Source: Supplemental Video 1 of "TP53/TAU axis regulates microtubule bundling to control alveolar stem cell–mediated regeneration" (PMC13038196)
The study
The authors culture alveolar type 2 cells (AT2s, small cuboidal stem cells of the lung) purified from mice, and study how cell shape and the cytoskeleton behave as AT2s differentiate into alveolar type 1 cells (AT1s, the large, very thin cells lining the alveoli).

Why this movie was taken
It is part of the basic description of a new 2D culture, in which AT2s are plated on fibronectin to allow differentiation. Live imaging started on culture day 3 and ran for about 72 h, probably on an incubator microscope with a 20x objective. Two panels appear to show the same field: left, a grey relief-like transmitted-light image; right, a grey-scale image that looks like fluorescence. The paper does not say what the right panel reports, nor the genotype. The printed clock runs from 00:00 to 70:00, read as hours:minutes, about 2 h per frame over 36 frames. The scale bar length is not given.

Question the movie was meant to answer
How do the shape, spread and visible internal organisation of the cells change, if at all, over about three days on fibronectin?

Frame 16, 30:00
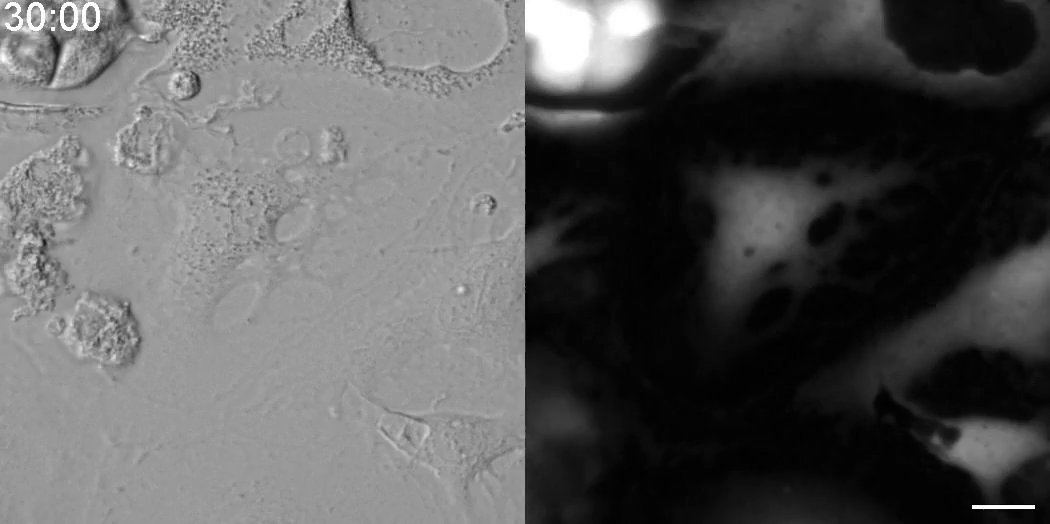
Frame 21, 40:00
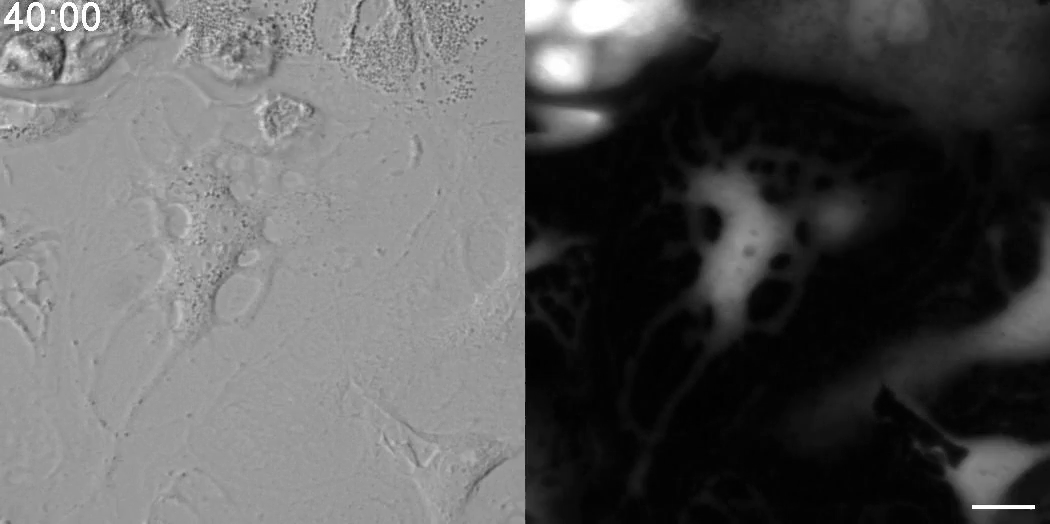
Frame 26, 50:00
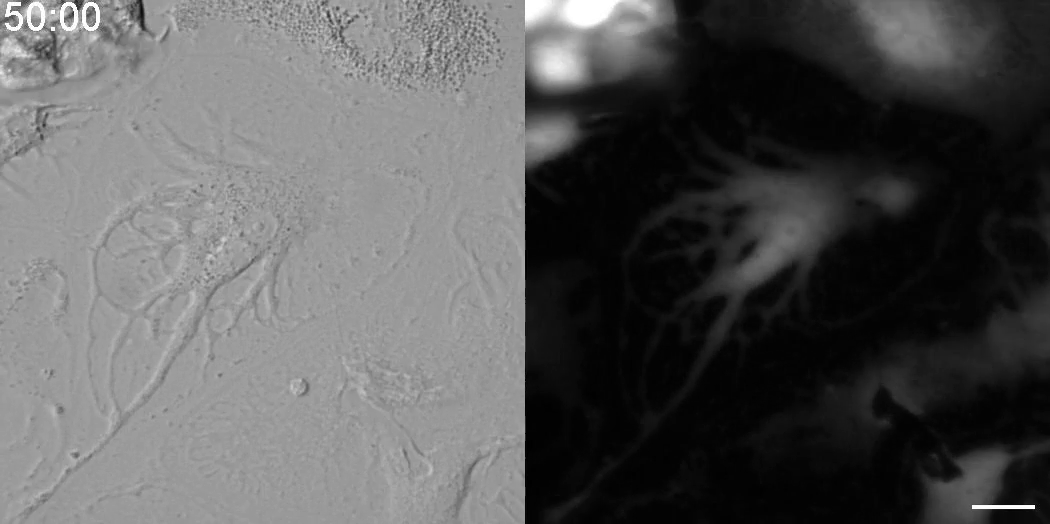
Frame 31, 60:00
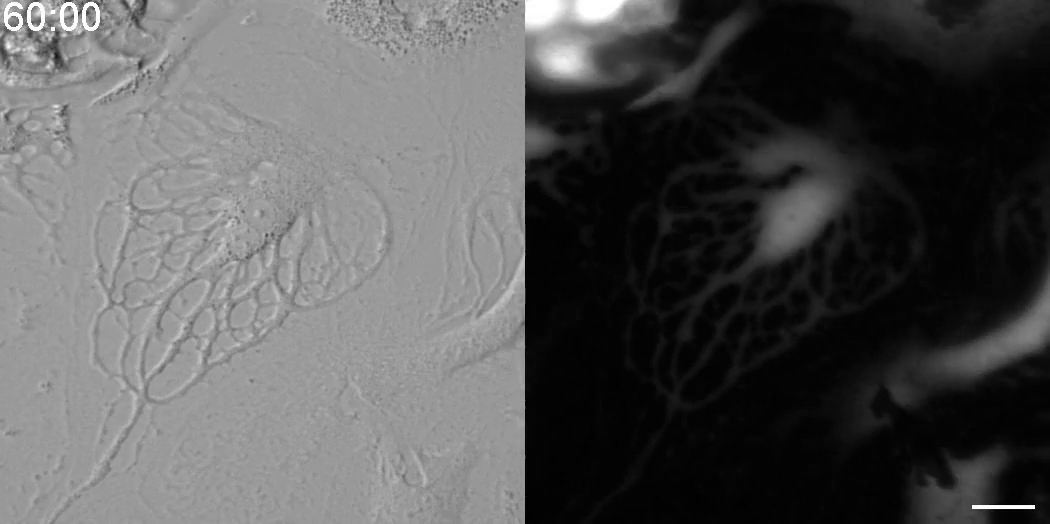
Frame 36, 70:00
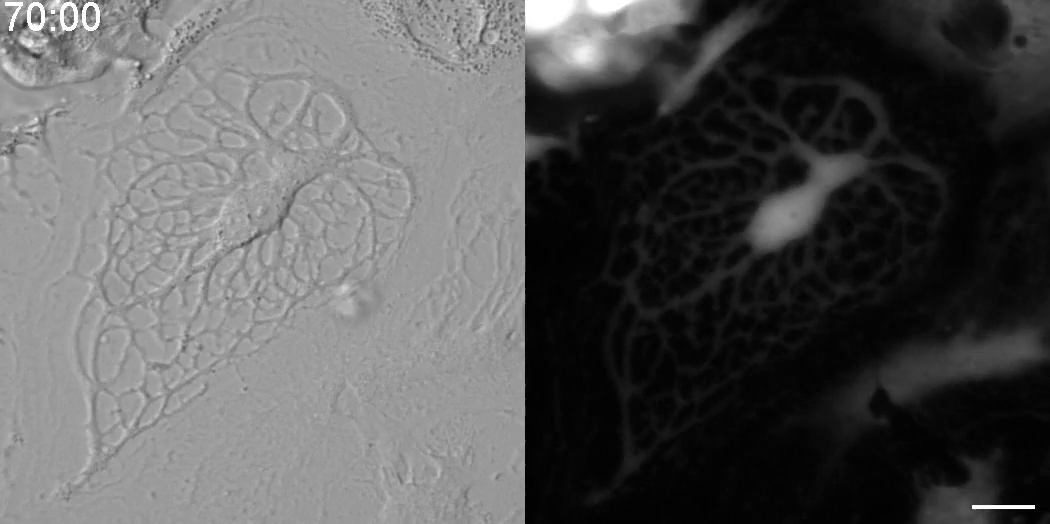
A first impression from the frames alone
The lattice refines as it grows: windows are subdivided instead of merging. Seen: at 56:00 several large windows lie between long cords; by 66:00-70:00 the same sectors hold many smaller polygons and extra cross-cords. Inference: a passive film rupturing under tension, or a foam-like network, would be expected to enlarge and merge its openings. Refinement suggests active cord addition, by arm growth and fusion or by condensation along internal tracks such as microtubules, and it limits purely contractile or dewetting explanations.

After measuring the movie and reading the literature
A flattening lung cell's lattice gets finer
In one cultured lung cell, the lattice of thick cords became finer over about 14 hours as new cross-cords divided large windows, although windows also merged and the cause was not tested.

What is missing comes first. One lattice cell was filmed, every two hours, with no microtubule label, inhibitor or second long movie. The cause of what follows is therefore untested.

An alveolar stem cell becoming an AT1 cell flattens into a very thin sheet. Late in that change, the cell in this movie carries a lattice of thick cords separated by dark windows. In a fixed region away from the core, windows rise from 28 at 56:00 to 48 at 70:00, and the median window shrinks from 923 to 584 pixels. Tracking gives 44 splits and 28 merges; splits lead in 4 of 7 intervals, and merges lead in 2. Comparing the ends directly gives 19 splits and 2 merges. The direction holds in 6 of 6 settings, weakly at the coarsest (31:26). So the lattice gets finer on balance, but it is not free of merging: one thin cross-cord seen from about 60:00 fades by 66-68:00.

The right sector is less simple. Its count rises from 1 to 11 by 62:00, then stays flat or falls slightly, depending on threshold; later density there comes mostly from a 41% shrinkage of the sector. Some basins may be noise, because plain background yields a few. Focus is an unlikely cause: a debris patch does not sharpen, though it is a weak control, and blurred late frames still hold more windows than the start.

How cords form is open. Two spur-like features were followed in one tail window. One began as an isolated spot and later connected to a cord, as if condensing in place; the other lengthened from a cord. Neither completed a join. In the paper's fixed cells, windows contain cytosolic GFP and fine microtubules fanning from the cords, so a new cord could be bundled from material already there. Some right-hand strands may be left when a thick flap drains. Refinement argues against simple coarsening, not against contraction or thinning.

The other four movies are microtubule-tip recordings; one shows a similar, apparently stable lattice.

The source paper reports the lattice, its microtubule and keratin content, and a progression from few bundles to a branched net, drawn in Fig 2D. I found no account of windows subdividing or merging; its Supplemental Figure 1D, from this experiment, was not available. Theory for keratin networks already contrasts degrading froths with meshes that favour more edge length. What remains new is a live, single-cell detail of a known maturation: modest, and best tested by minute-scale imaging of labelled microtubules and membrane, with and without TAU or myosin II.

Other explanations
1. Thick cytoplasm drains and frays, leaving strands. For: a smooth bright flap at frames 28-30 gives way to strands on the upper right. Against: cross-cords also appear in already dark tail and left windows. About 25% as main cause; likely contributes on the right.
2. Compaction moves cords together. For: right sector shrinks 41%, and after 62:00 this accounts for most of its density rise. Against: its absolute count rises before 62:00, and the tail region extends. About 8% as main cause.
3. Focus or contrast reveals existing faint cords. For: sub-threshold material can lie in windows, and the background produces some false basins. Against: debris patch not sharper, late blur keeps the rise. About 7%.
4. Film rupture with real holes: fixed cells have GFP or AGER signal in windows, but this live cell was not tested. Refinement does not rule out contraction or dewetting-like drainage, since repeated perforation also adds windows.

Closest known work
Nearest, opened: PMC13038196 (source): same lattice and a fixed-time progression from few bundles to a branched net. Left as new: only the live window-by-window account in one cell, namely net splitting with concurrent merging. Also opened: PMC8741771, theory of polygonal keratin networks; froths and ER tubule networks degrade by cell collapse or expansion unless new tubules form, negative tension favours more edge length. Same: non-coarsening polygonal bundle mesh. Differs: theory, keratin, smaller meshes, no AT1 cell, no measured splitting. Not opened, abstracts only: PMC5490010 (endothelial dewetting tunnels, true holes); PMC7010626 (keratin elongation and fusion). No paper on live window subdivision in AT1 cells surfaced in 7 searches.

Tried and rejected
Closed-skeleton segmentation left visible windows open and was replaced by watershed. 'No merging' rejected: 28 of 72 tracked events are merges and one cord fades. 'Refinement rules against contraction' rejected as too strong. 'Spurs grow and fuse' narrowed: neither followed spur completed a join, and one began as an isolated spot. Through-holes not adopted because fixed cells have GFP in windows. Searches on dewetting tunnels, fenestrae and podocytes gave no match.

